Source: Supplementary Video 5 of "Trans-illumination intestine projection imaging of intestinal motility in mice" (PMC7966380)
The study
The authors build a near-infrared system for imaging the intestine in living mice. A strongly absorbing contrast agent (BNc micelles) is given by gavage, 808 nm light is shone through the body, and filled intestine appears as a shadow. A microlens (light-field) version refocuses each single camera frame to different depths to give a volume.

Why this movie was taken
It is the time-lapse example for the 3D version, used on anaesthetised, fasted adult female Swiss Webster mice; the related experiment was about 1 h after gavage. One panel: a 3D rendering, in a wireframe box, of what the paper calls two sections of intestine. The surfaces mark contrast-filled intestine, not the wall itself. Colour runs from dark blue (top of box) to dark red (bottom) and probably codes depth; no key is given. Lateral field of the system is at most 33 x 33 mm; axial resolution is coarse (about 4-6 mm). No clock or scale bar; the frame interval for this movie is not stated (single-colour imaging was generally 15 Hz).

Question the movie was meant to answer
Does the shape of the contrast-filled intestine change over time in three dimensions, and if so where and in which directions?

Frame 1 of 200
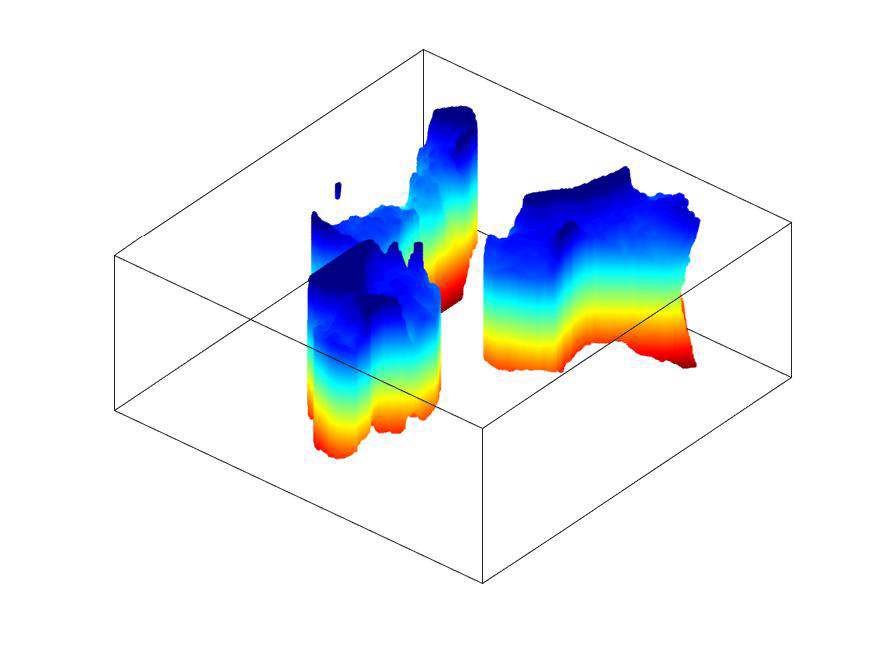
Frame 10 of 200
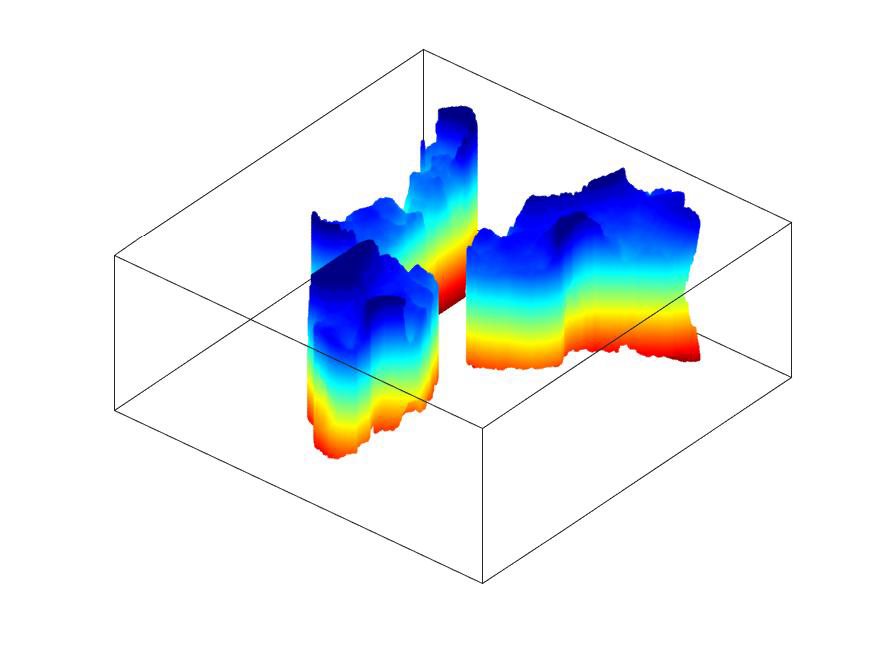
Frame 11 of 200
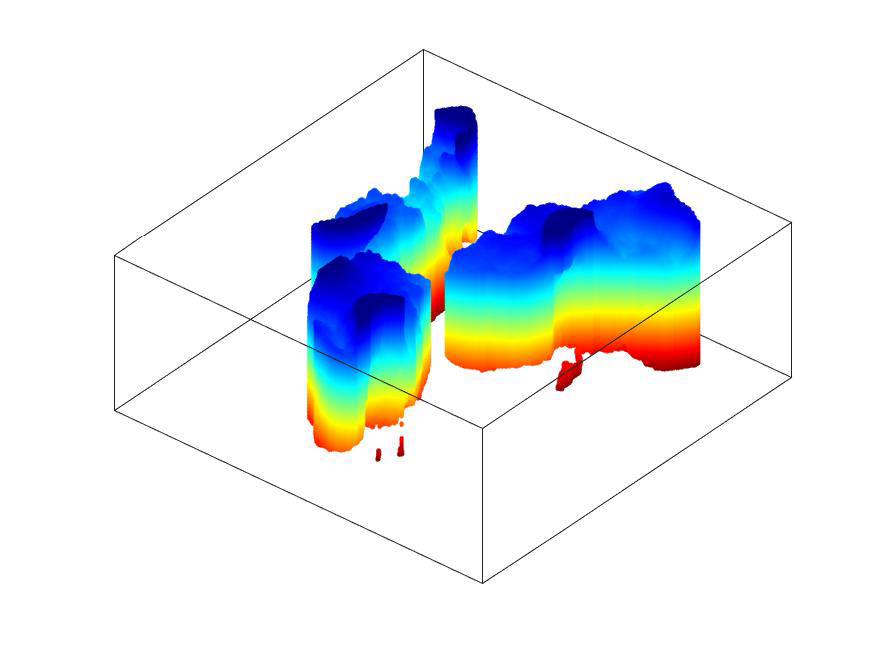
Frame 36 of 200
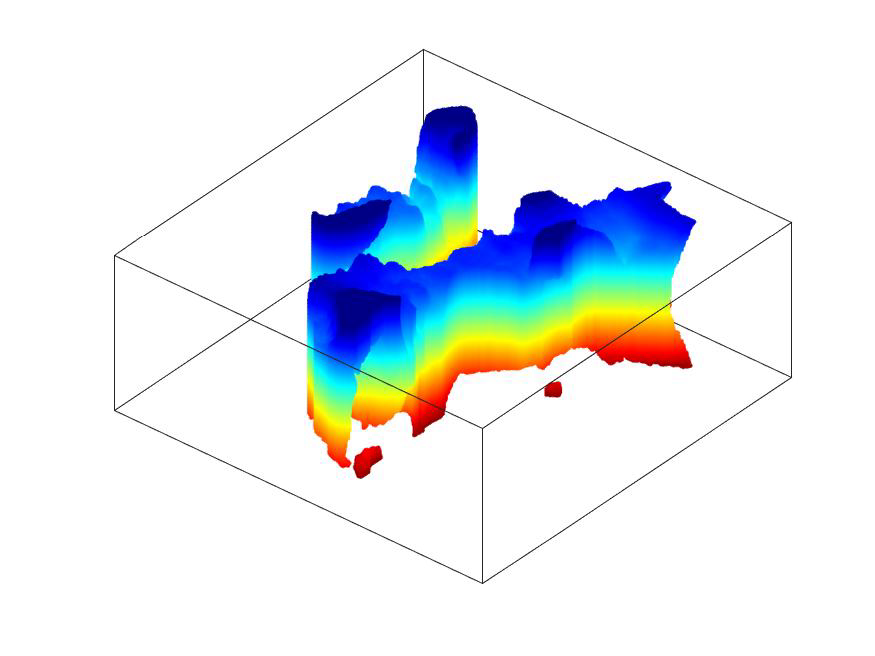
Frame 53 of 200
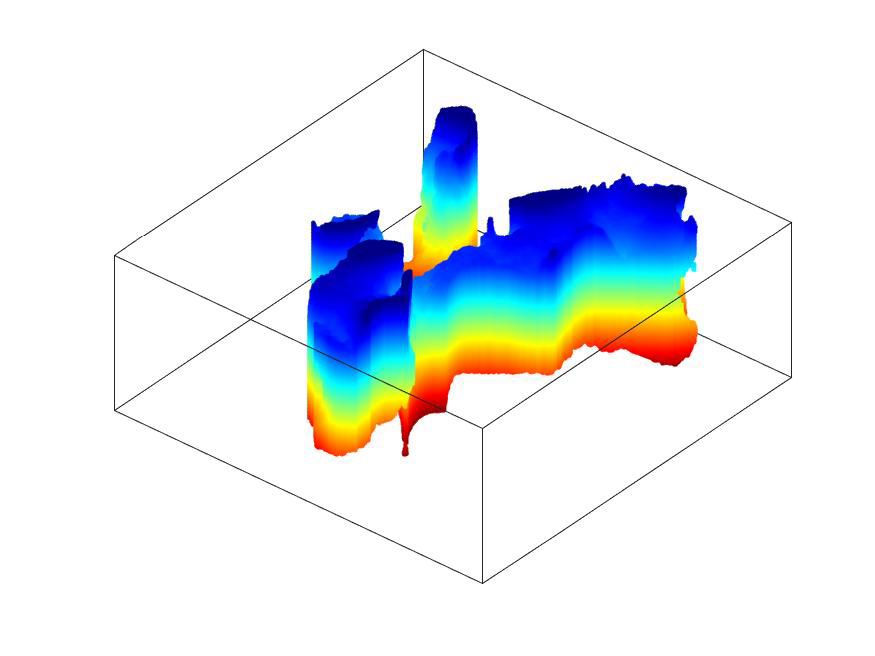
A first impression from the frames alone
The starting configuration returns about 108 frames later, including a detached fleck at the same place. Seen in frames: at frame 109 the gap reopens in the same region as at frame 1. By frame 120 its inner face lies where the elongated section's edge lay at the start, with a similar gap width. A small shallow fleck detached above the near end's back rim at frame 1 reappears at the same position at 109, where it looks like the remnant of a rim hook visible at 103-106. The notes dismissed the first fleck as a threshold effect. Its return in the same overall state suggests the opening gap is one phase of a repeating cycle, not a fixed separation between two sections (inference). The match is partial: the outer face is waisted at frame 1 and flat at 109.

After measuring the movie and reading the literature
The gap is a plotted, repeating gut contraction
The gap that reopens in this 3D mouse-gut movie is a squeeze that, once under way, recurs about every three seconds at shifting positions along one piece of intestine and is already plotted in the paper's Figure 8d; the scene as a whole is not shown to return to its starting state after 108 frames.

The gut loop in this movie is repeatedly pinched, and the pinch is drawn as a break when contrast falls below the surface threshold. The first reader saw breaks at frames 1 and 109 and proposed that the starting state had returned. The proposed test on raw volumes cannot be run; only rendered surfaces exist. On these, five breaks occur in 200 frames, under nine of nine measurement settings. The two the reader saw are at the same place (x=460), but the other three lie elsewhere. Three of three complete intervals are 44-47 frames; one early beat is missing.

The whole does not clearly return. Frame 109 ranks third of 180 matches to frame 1, but 2,825 other pairs are as alike. With the neck masked, the best matches are frames with the gap shut, and the far end ranks 122nd. In the reader's favour, the near end and rear section are unusually alike (99th percentile), and similarity has a small peak at a lag of 106 frames, near four intervals of a separate jolt every 26 frames. The fleck is no marker: it is also detached at frame 20 with the gap closed, and absent from three of five gap episodes.

The source paper plots this event. Eight of eight jolts match stripes in Fig. 8d within 1.2 frames at about 15 frames per second, and no later stretch of that figure fits as well (12 of 12 worse). On that clock the figure's blobs begin and end within 0.45 s of the gaps, and their positions follow the same order in five of five episodes; six of six later stretches do not. So the movie is very probably the first 13 s of that recording. The figure was read by eye, unblinded, and the paper does not state the link. Methods say low values are contractions. Over its 33 s the figure shows about 0.32 Hz and no regular 7.2 s return. The authors report 0.380 +/- 0.085 Hz under anesthesia, and Fig. 2d shows contraction sites being staggered and reused. Video 4, the one other movie opened, has a 47-frame rhythm on intestine, weaker than its body-wide faster one.

Seen: a break recurring in one loop of one mouse, with shifting site. Untested: its pacemaker or neural cause, breathing as the source of the jolts (their 35/min is below a published 75-97/min), and why frames 1 and 109 share a site. The reader was right that the gap is a phase of something repeating; it lies within one section, not between two, and it is segmentation already in print.

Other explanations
1. True whole-configuration cycle of about 108 frames (7.2 s): 4%. For: small lag-106 similarity peak; near end plus rear section at the 99th percentile. Against: three other gap openings; far end rank 122 of 180; neck-masked best matches have a closed gap. Fig. 8d runs for 33 s without a regular 7.2 s return: same-site blobs lie about 7, 16 and 9 s apart (by eye). Only one 108-frame repeat fits into the movie, so it cannot be excluded from the movie alone.

2. Respiration opens the gap: 3%. For: jolts at 62 and 167 coincide with an opening and a closing. Against: jolts come every 26 frames and gaps every 45; at jolts 34, 84 and 142 the gap stays shut. That the jolts are breaths is an inference: they run at about 35/min, while PMC4858227 measured 75-97/min under isoflurane, which counts against it unless anesthesia was deeper or different.

3. Threshold or reconstruction artefact as the whole cause of the gap: about 1%. Against: it matches an independent intensity map in time and order of place. For the fleck alone, a threshold or rim effect is preferred (about 85%): one fixed spot, joined or detached by small changes, not tied to the gap.

4. Fixed boundary between two sections: below 1%; the bridge closes for most of the movie and the break site moves.

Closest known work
PMC7966380 (source, opened): nearest. Same phenomenon and very probably the same recording (Fig. 8d). Left as new: only that frames 1 and 109 happen to look alike, which is not shown to mean anything.

PMC3989585 (opened): review of segmentation as stationary or short-distance rhythmic contractions tied to slow waves, with waxing and waning. Same motor pattern; no 3D in vivo imaging.

PMC4740389 (passages opened): wave drops and phase slips in mouse intestine, a possible account of a missing beat; ex vivo and model, 40-50/min, faster than here.

PMC7817771 (search abstract only): ex vivo mouse contractions clustered at a minute rhythm; slower.

PMC4885742 (origin of segmentation): could not be opened.

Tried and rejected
Similarity matrix with the neck kept, isolated and masked, and near and far ends separately: no consistent 1-109 state, though the near end is alike. Colour-based distance with neck masked: frame 109 ranks 10th, best 42. Fleck as state marker: rejected by frame 20. Respiration as gap driver: rejected by its different period. Duplicate frames as cause: only two adjacent pairs. Alignment of the movie to later windows of Fig. 8d, as a control: worse in 12 of 12 for jolts and 6 of 6 for blob positions. Gap episodes as a product of my cut-off: rejected, 9 of 9 settings agree. One script failed for memory after the fleck output; rerun in a check.

